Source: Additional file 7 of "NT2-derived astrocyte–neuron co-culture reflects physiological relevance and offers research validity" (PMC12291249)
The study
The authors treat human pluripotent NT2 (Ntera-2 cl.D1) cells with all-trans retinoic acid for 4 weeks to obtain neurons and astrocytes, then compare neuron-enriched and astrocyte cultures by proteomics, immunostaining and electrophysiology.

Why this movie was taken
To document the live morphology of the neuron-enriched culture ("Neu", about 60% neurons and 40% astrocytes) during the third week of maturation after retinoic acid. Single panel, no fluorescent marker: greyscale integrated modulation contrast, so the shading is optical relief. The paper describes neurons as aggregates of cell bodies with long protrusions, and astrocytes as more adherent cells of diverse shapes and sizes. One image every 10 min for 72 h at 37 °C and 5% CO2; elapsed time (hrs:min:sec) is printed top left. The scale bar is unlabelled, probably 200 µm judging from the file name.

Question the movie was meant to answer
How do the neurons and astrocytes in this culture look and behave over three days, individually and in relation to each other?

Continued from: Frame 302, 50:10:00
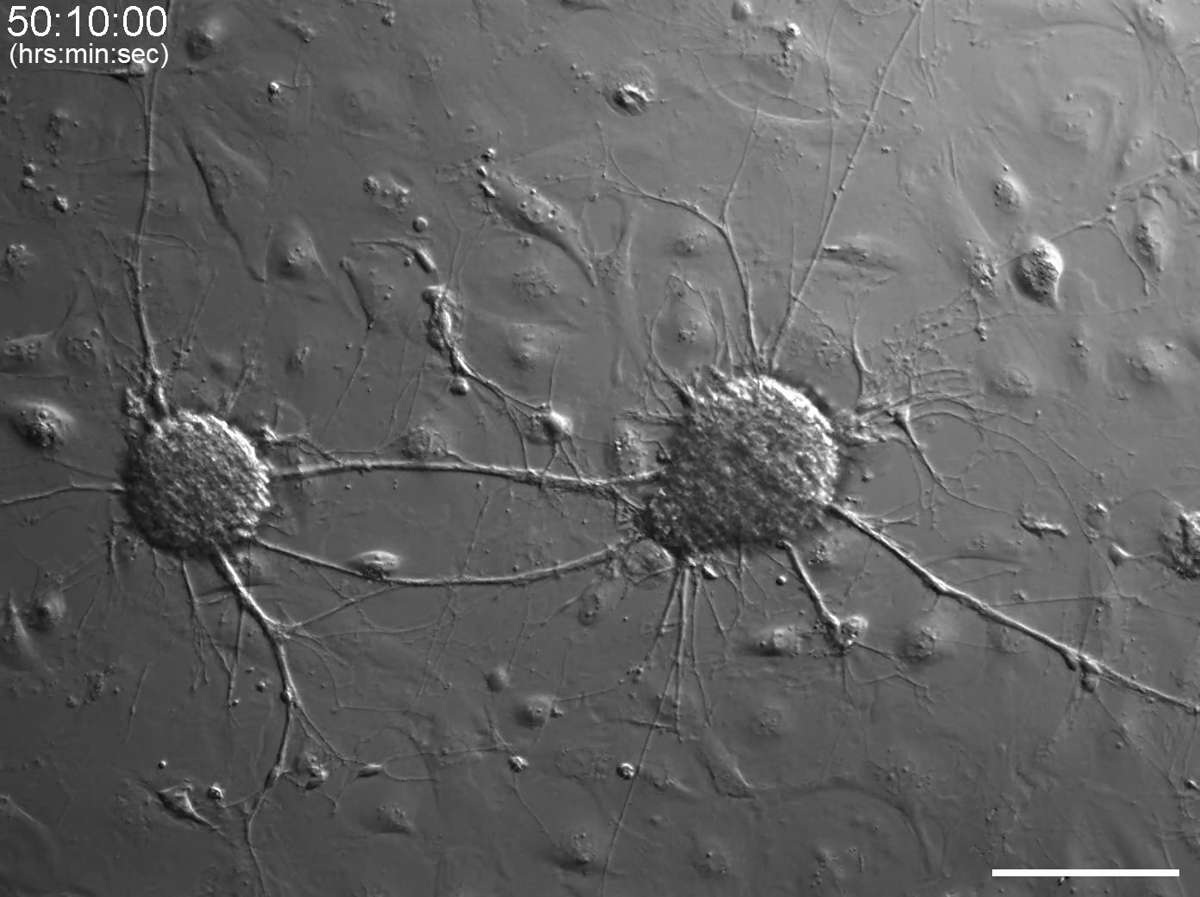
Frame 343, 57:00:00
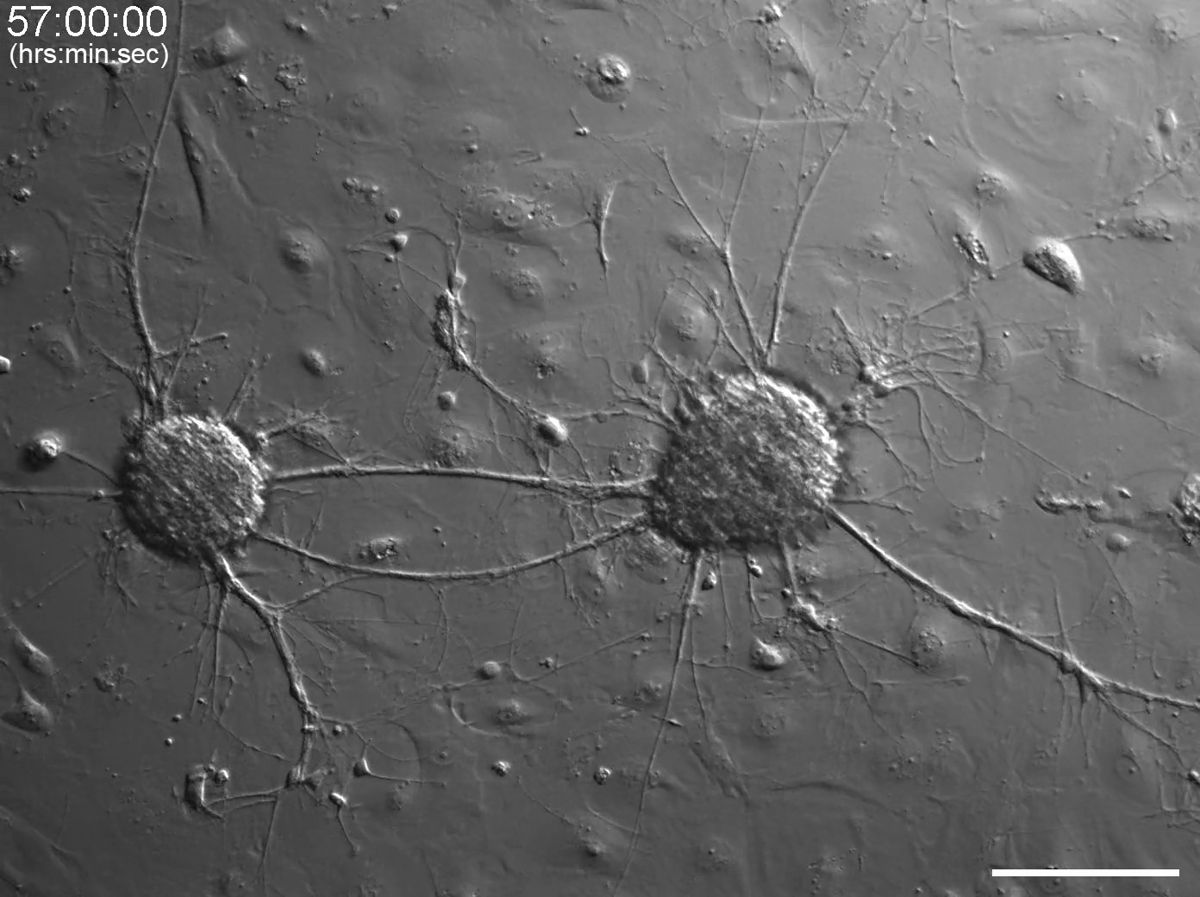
The fused neuronal pair is compacting rather than moving closer to the left aggregate. The smallest aggregate's shoulder is absorbed and the rim facing the left aggregate draws in by roughly 10 µm, while the far rim barely moves. Cohesion within the pair would explain this. The net pull I inferred earlier has therefore stalled or is balanced. The strands below, fanned out before, gather mostly into one trunk by 52:30, so that unzippering was reversible.

The far-side fan loses its firm hold. Its node shifts roughly 50 µm outward along the rim, its thick stubs thin to fine links, and the branch below it slackens into loops, consistent with released tension. Meanwhile the body on the side link gains a tuft of fine processes, by sprouting or by splaying of bundled neurites.

The freed cord loses its outer hook by 54:40 and straightens, and its end cell now has a distinct neurite link to the fused pair. Beyond the fan, the compact teardrop-shaped presumed astrocyte changes outline without spreading or dividing, so contraction can last for hours.

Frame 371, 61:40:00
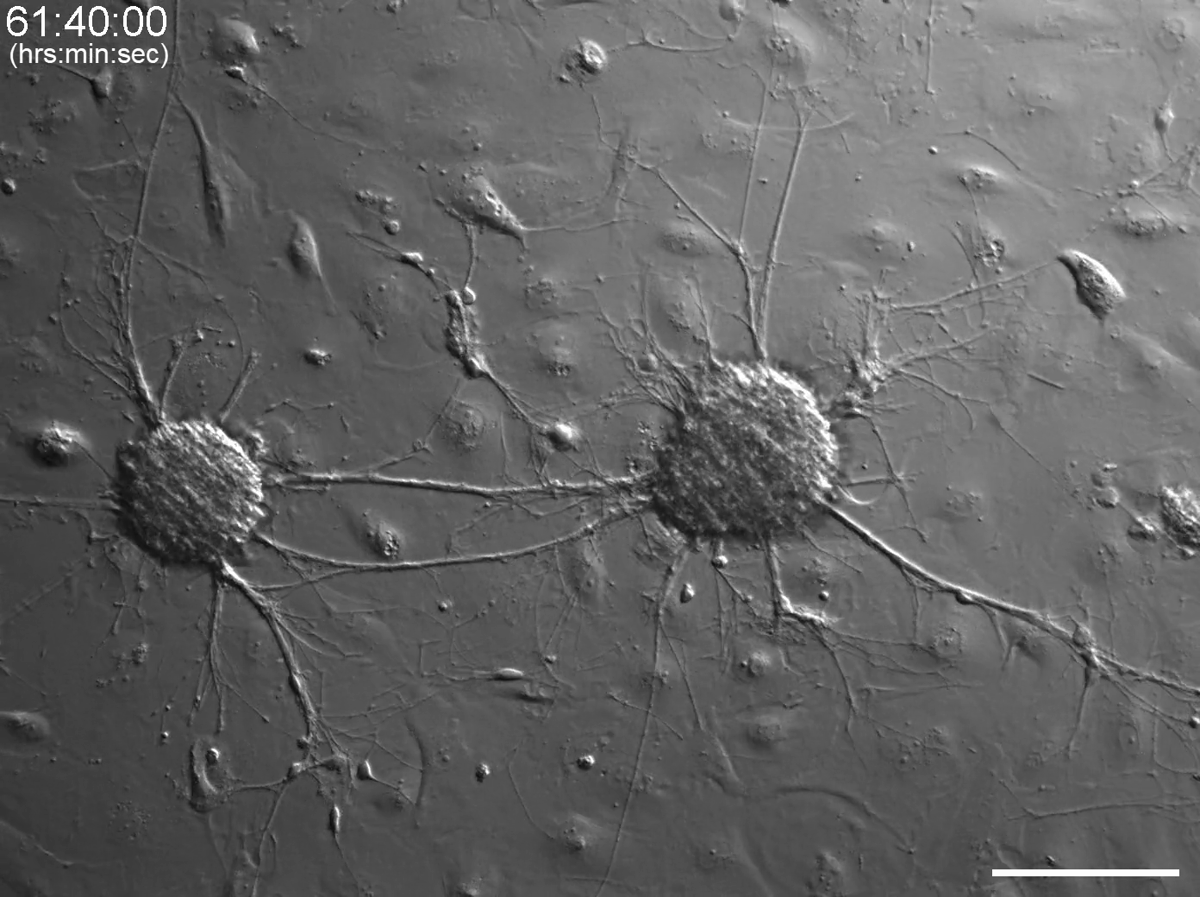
The neurons are trading weakly held branches for new bundles around two nearly stationary aggregates. On the fan beside the fused pair, the slack loops are gone by 58:30, probably withdrawn after losing their anchors, and the long branch toward the outer clump breaks up after 60:50. The remaining neurites gather into clearer strands, some reaching the teardrop-shaped presumed astrocyte.

That cell narrows into a curved body with its tip at those neurites, while its bulk moves roughly 40 µm away from the pair, fastest after 60:50. Inward neurite pull cannot explain this direction; crawling is likelier, with the tip perhaps still adhering.

Below the pair, the short cable tightens into a sharply bent trunk by 58:30, whereas the left aggregate's upper and lower cables splay, so bundling remains local.

The compact cell beside the short cable flattens by 57:50, favouring an astrocyte. Above the freed cord, a flat cell contracts by 59:20, then becomes wedge-shaped with trailing processes, undivided.

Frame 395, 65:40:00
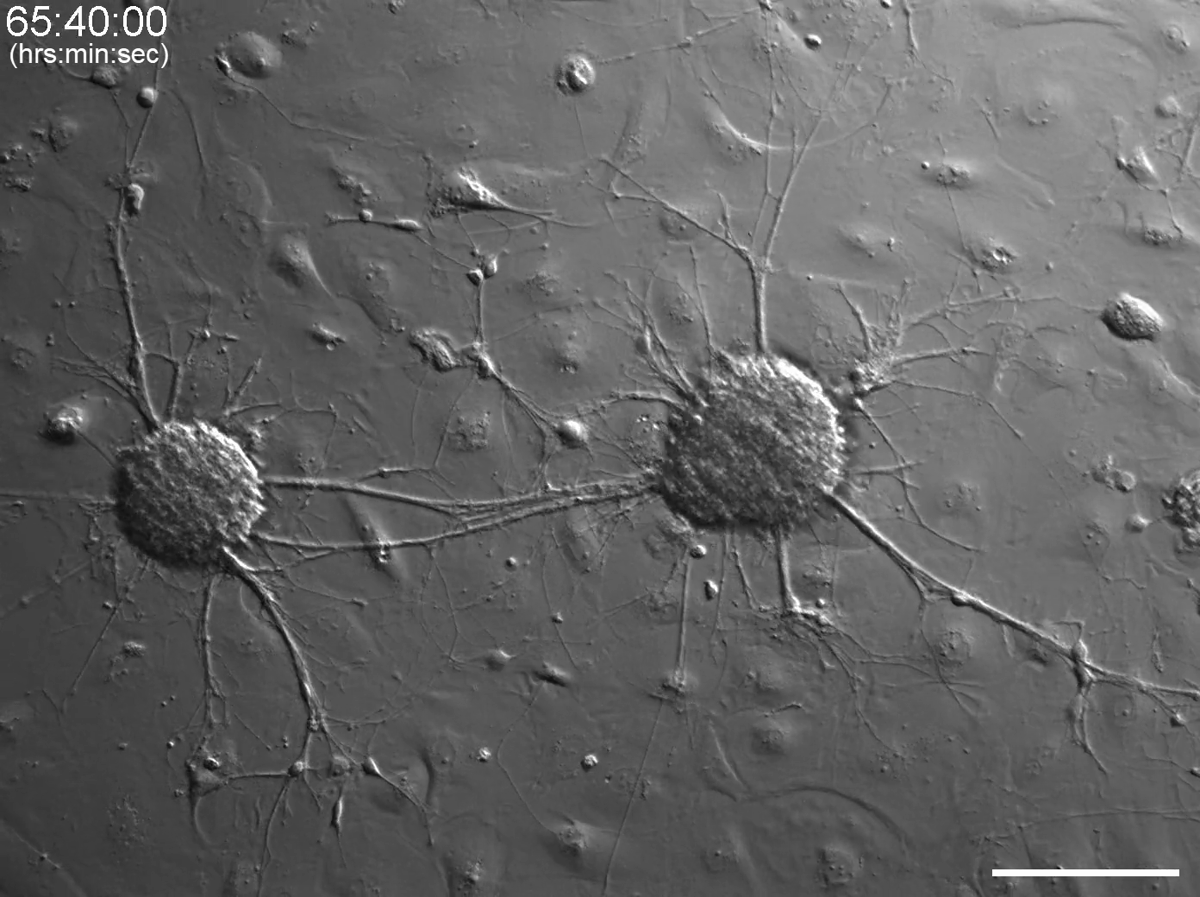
The neurons are zippering long cables together. The two cables linking the aggregates now share their last stretch before the fused pair: the lower one loses its deep curve and joins the main one, mostly after 63:40, while the pair shifts roughly 10 µm away. Neurite adhesion would explain the joining. In mouse olfactory cultures adhesion drives zippering and axon tension opposes it (PMC5478281), so the stretch probably helped only by bringing the cables side by side. The cables above the pair merge into one trunk, and the left aggregate's splayed upper cable re-bundles; a small body appears on it by 62:20 and moves slowly outward, possibly a migrating neuron.

The freed cord gives way between 63:00 and 63:40. Its beaded bulk collapses into a curled clump, leaving small bodies on a thin strand, as expected if a stretched attachment fails.

The presumed astrocyte at the fan withdraws its tip by 63:00 and rounds into an oval. It moves about 50 µm outward, fastest before the tip is withdrawn and slower afterwards. Crawling therefore remains likelier than neurite pull, and the neurites were at most a weak tether.

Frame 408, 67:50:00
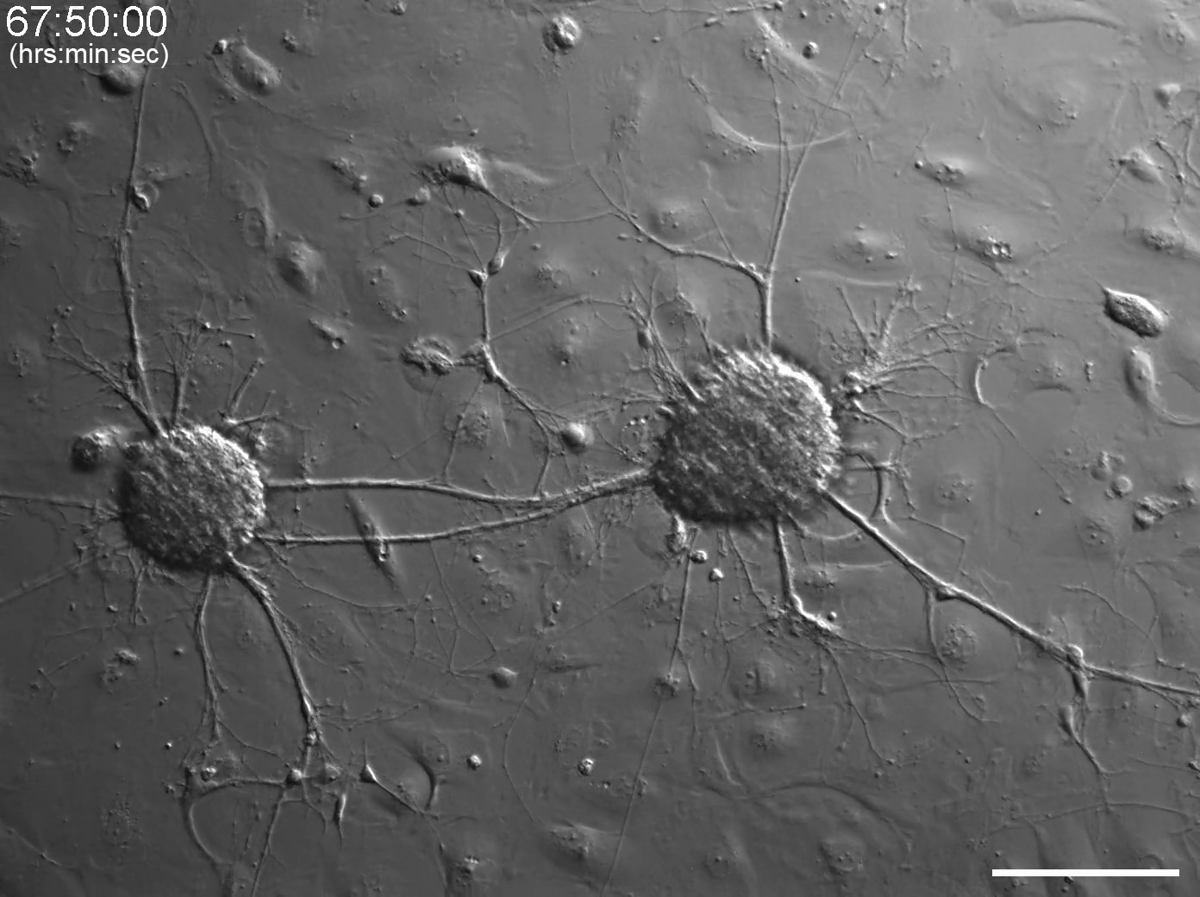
The neurons are completing the zippering of the two aggregate-linking cables. The loose strands near the fused pair close into one clean bundle, mostly by 67:10, and both cables run straighter; neurite adhesion outweighing tension at the junction fits, with little aggregate movement. The fan on the pair's far side does the opposite: its long thick branches dwindle into splayed fine ones, probably through unzippering and retraction of poorly anchored neurites.

The left aggregate gathers in another cell. The compact body beside it, linked by a thin process at the start, moves roughly 35–40 µm to the rim, fastest before about 66:40. Neurite pull or crawling could explain this.

The freed cord's remnant is being rewired rather than lost: its small bodies separate, while fine neurites connect it to the wedge-shaped cell's process, which now reaches the branch above the pair.

The presumed astrocyte beyond the fan nearly stops and draws out a pointed tip. Below it, from about 66:40, a previously inconspicuous flat cell stands out as an elongated body with a tail, probably contracting.

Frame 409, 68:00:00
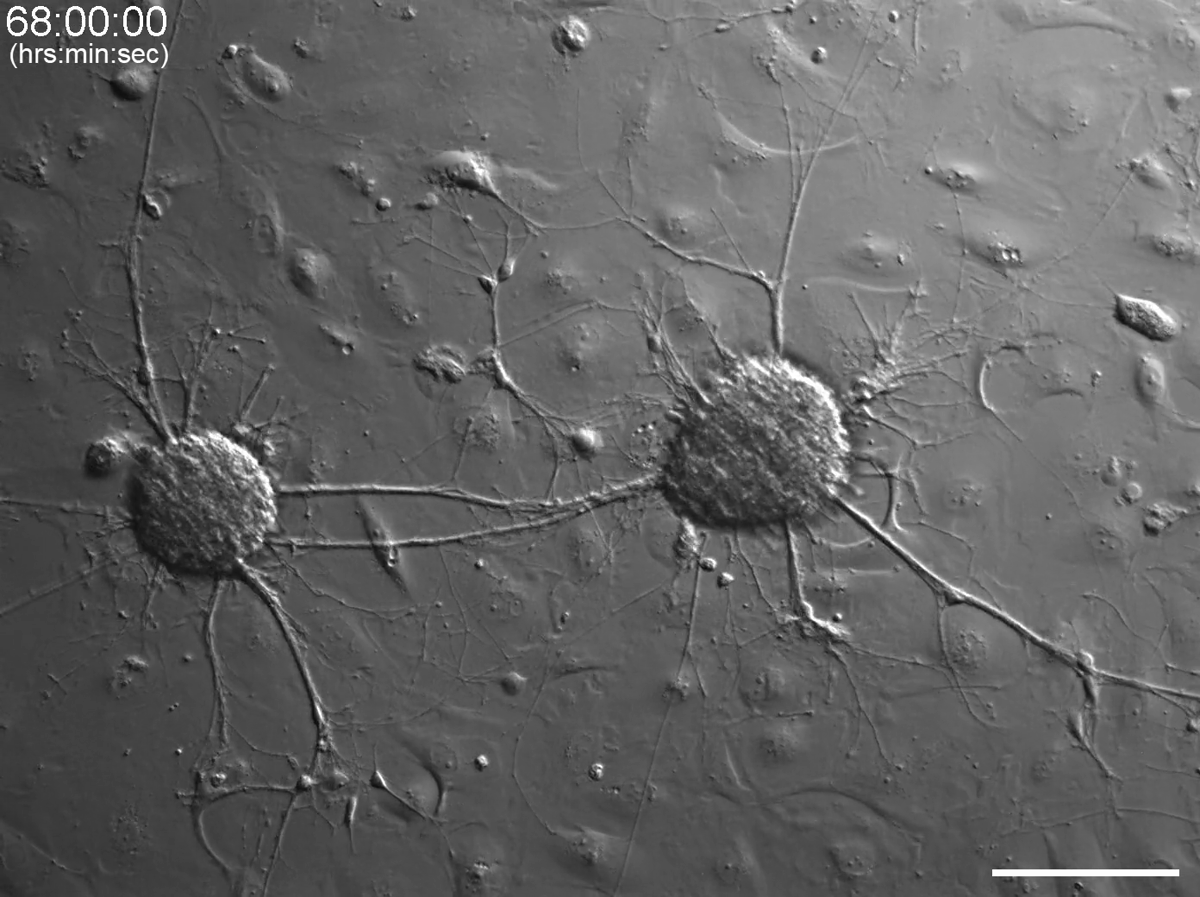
The neurons and presumed astrocytes do not visibly rearrange in these ten minutes. Aggregates, neurites and flat cells all shift together by about 12 µm if the bar is 200 µm, with their spacing preserved, so this is the field moving rather than traction or migration.

Within that frame, the two zippered cables stay joined before the fused pair, so their neurite adhesion is holding for now. The cell collected by the left aggregate keeps its place at the rim, and the freed cord's remnant keeps its small bodies and its fine links to the wedge-shaped cell. The presumed astrocyte beyond the fan stays compact, while the elongated cell below it may shorten slightly, too little to call contraction. This quiet interval fits a network whose larger rearrangements have mostly taken tens of minutes to hours.

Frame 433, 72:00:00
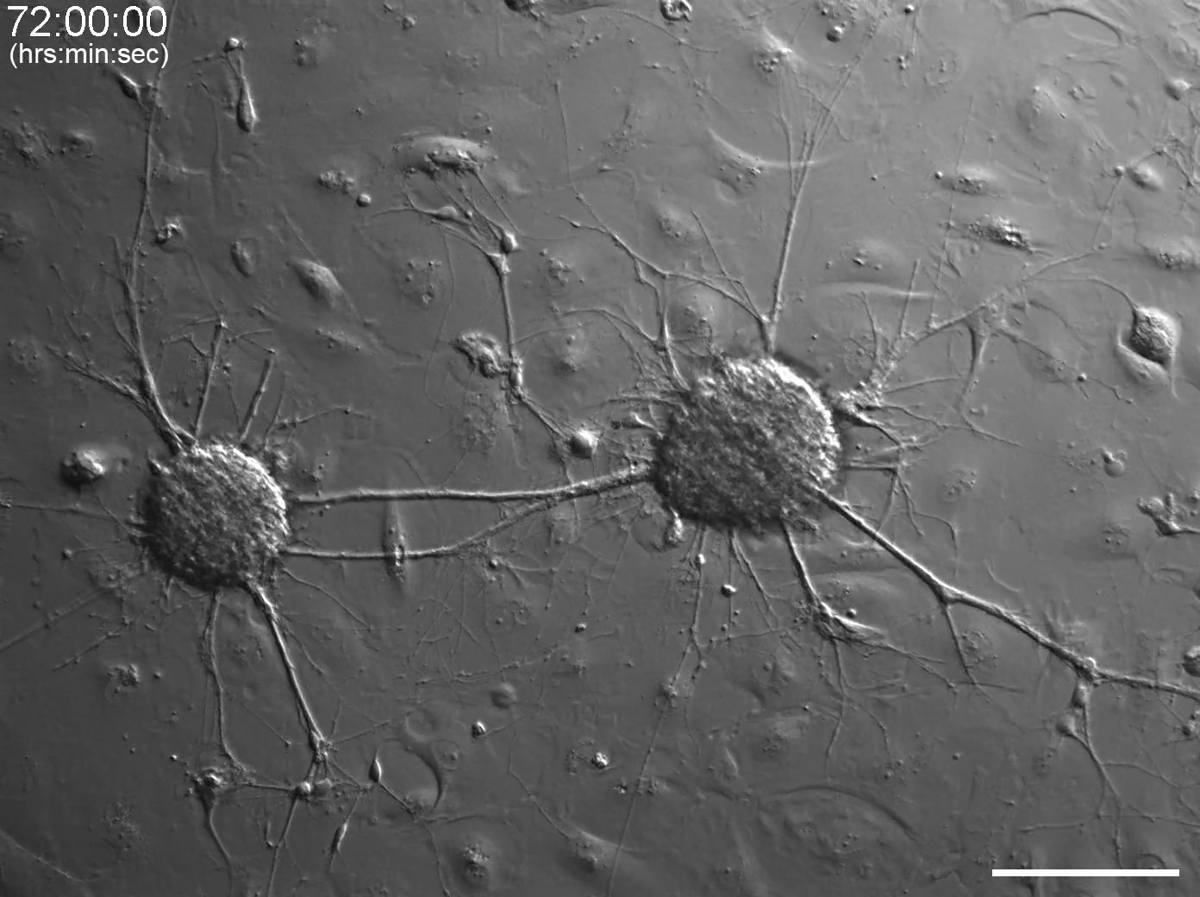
The left neuronal aggregate moves toward the fused pair: their separation shortens by roughly 20 µm, steadily over the four hours and more than the field shift explains. Tension in the zippered cables is likely; their junction also extends slightly farther from the pair, and a side branch to the main cable disappears after 70:00. The compact cell beside the left aggregate is left behind across a widening gap, so its capture was only temporary.

Above the pair, the trunk's fork slides about 30 µm toward the rim, showing neurites unzippering. The fan does not simply continue to decline: one long strand thickens and runs outward past the compact presumed astrocyte.

The wedge-shaped presumed astrocyte flattens by about 70:00 and loses its long process to the pair's branch. Beyond the fan, the elongated cell shortens into a compact body by about 69:30, meets the compact presumed astrocyte above it by 71:10, and then spreads as a thin margin along its lower side; contact between flat cells is visible, its effect is not. Over three days, neuronal aggregates merged and exchanged anchors while presumed astrocytes repeatedly contracted and spread without clear division.

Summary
NT2-derived neurons hold their cell bodies together in cohesive aggregates, linked by neurite cables that zipper, split and change anchors. Presumed astrocytes lie flat between them. From 0 to about 26 h the aggregates kept their layout while fine branches consolidated. The main cable straightened by 10:00, was kinked by a side branch around 28:30, and partly relaxed when the branch let go by 31:00.

From about 26 h the smallest aggregate moved toward the largest. It made contact between 37:30 and 39:30, and its shoulder had been absorbed by 57:00. Tension in shared neurites, followed by cell–cell adhesion, is the likely cause. The cable it had carried then joined the fused pair directly, and by 67:50 had zippered to the main cable near the pair. The centres of the two large aggregates ended only about 25 µm closer than at the start, if the bar is 200 µm, mostly after 68 h; the gap between their facing rims narrowed more, partly because the absorbed aggregate fills that side.

Throughout, presumed astrocytes contracted, re-spread and sometimes crawled, typically over tens of minutes to hours, without clear division. One of them, beyond the largest aggregate's side link, can be followed through the whole record and stays a single cell.

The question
The movie answers this partly. It shows neuronal behaviour well: clustered cell bodies and long cables at 00:00, approach of two aggregates at 35:30, one rounded body at 57:00, and zippered cables at 72:00. Individual neurons are mostly hidden inside aggregates; the bipolar cell at 35:30 is a probable exception. Flat cells show varied, changing shapes, clearest between 23:00 and 29:30.

Their relation is less clear. Neurites cross or end near presumed astrocytes, and some cells changed shape as links were lost (13:10 to 13:30), but adhesion, guidance and support are not shown. Without markers, identities rest on shape, and flat cells can briefly become spindles. One field cannot confirm the 60:40 ratio.

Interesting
First, aggregates approached and fused along a neurite bridge. This could mean neurite tension remodels the network, with cohesion completing fusion. Fusion is fairly certain; its cause is moderately so. Laser-cutting the bridge should stop the approach. Local myosin II inhibition is a less certain test, as blebbistatin had no visible effect on axon tension in olfactory explants (PMC5478281). Blocking N-cadherin should instead impair fusion after contact.

Second, presumed astrocytes contracted and spread repeatedly, for example around 15:20 to 25:40 and 26:20 to 29:30. This could be motility, a response to neurites, or a stress effect of culture or imaging. The shape changes are certain; their cause and cell type are not. A GFAP-promoter reporter with calcium imaging, astrocyte-only controls and varied light exposure would separate these.

Third, cables zippered and unzippered as loads shifted, notably from 50:10 to 52:30 and 63:40 to 67:10. In olfactory cultures adhesion closes such zippers and tension opens them (PMC5478281), and the same balance may set the wiring here. I am confident that bundling is reversible, less so about tension. Controlled micropipette pulling, with and without NCAM blockade, would test this.

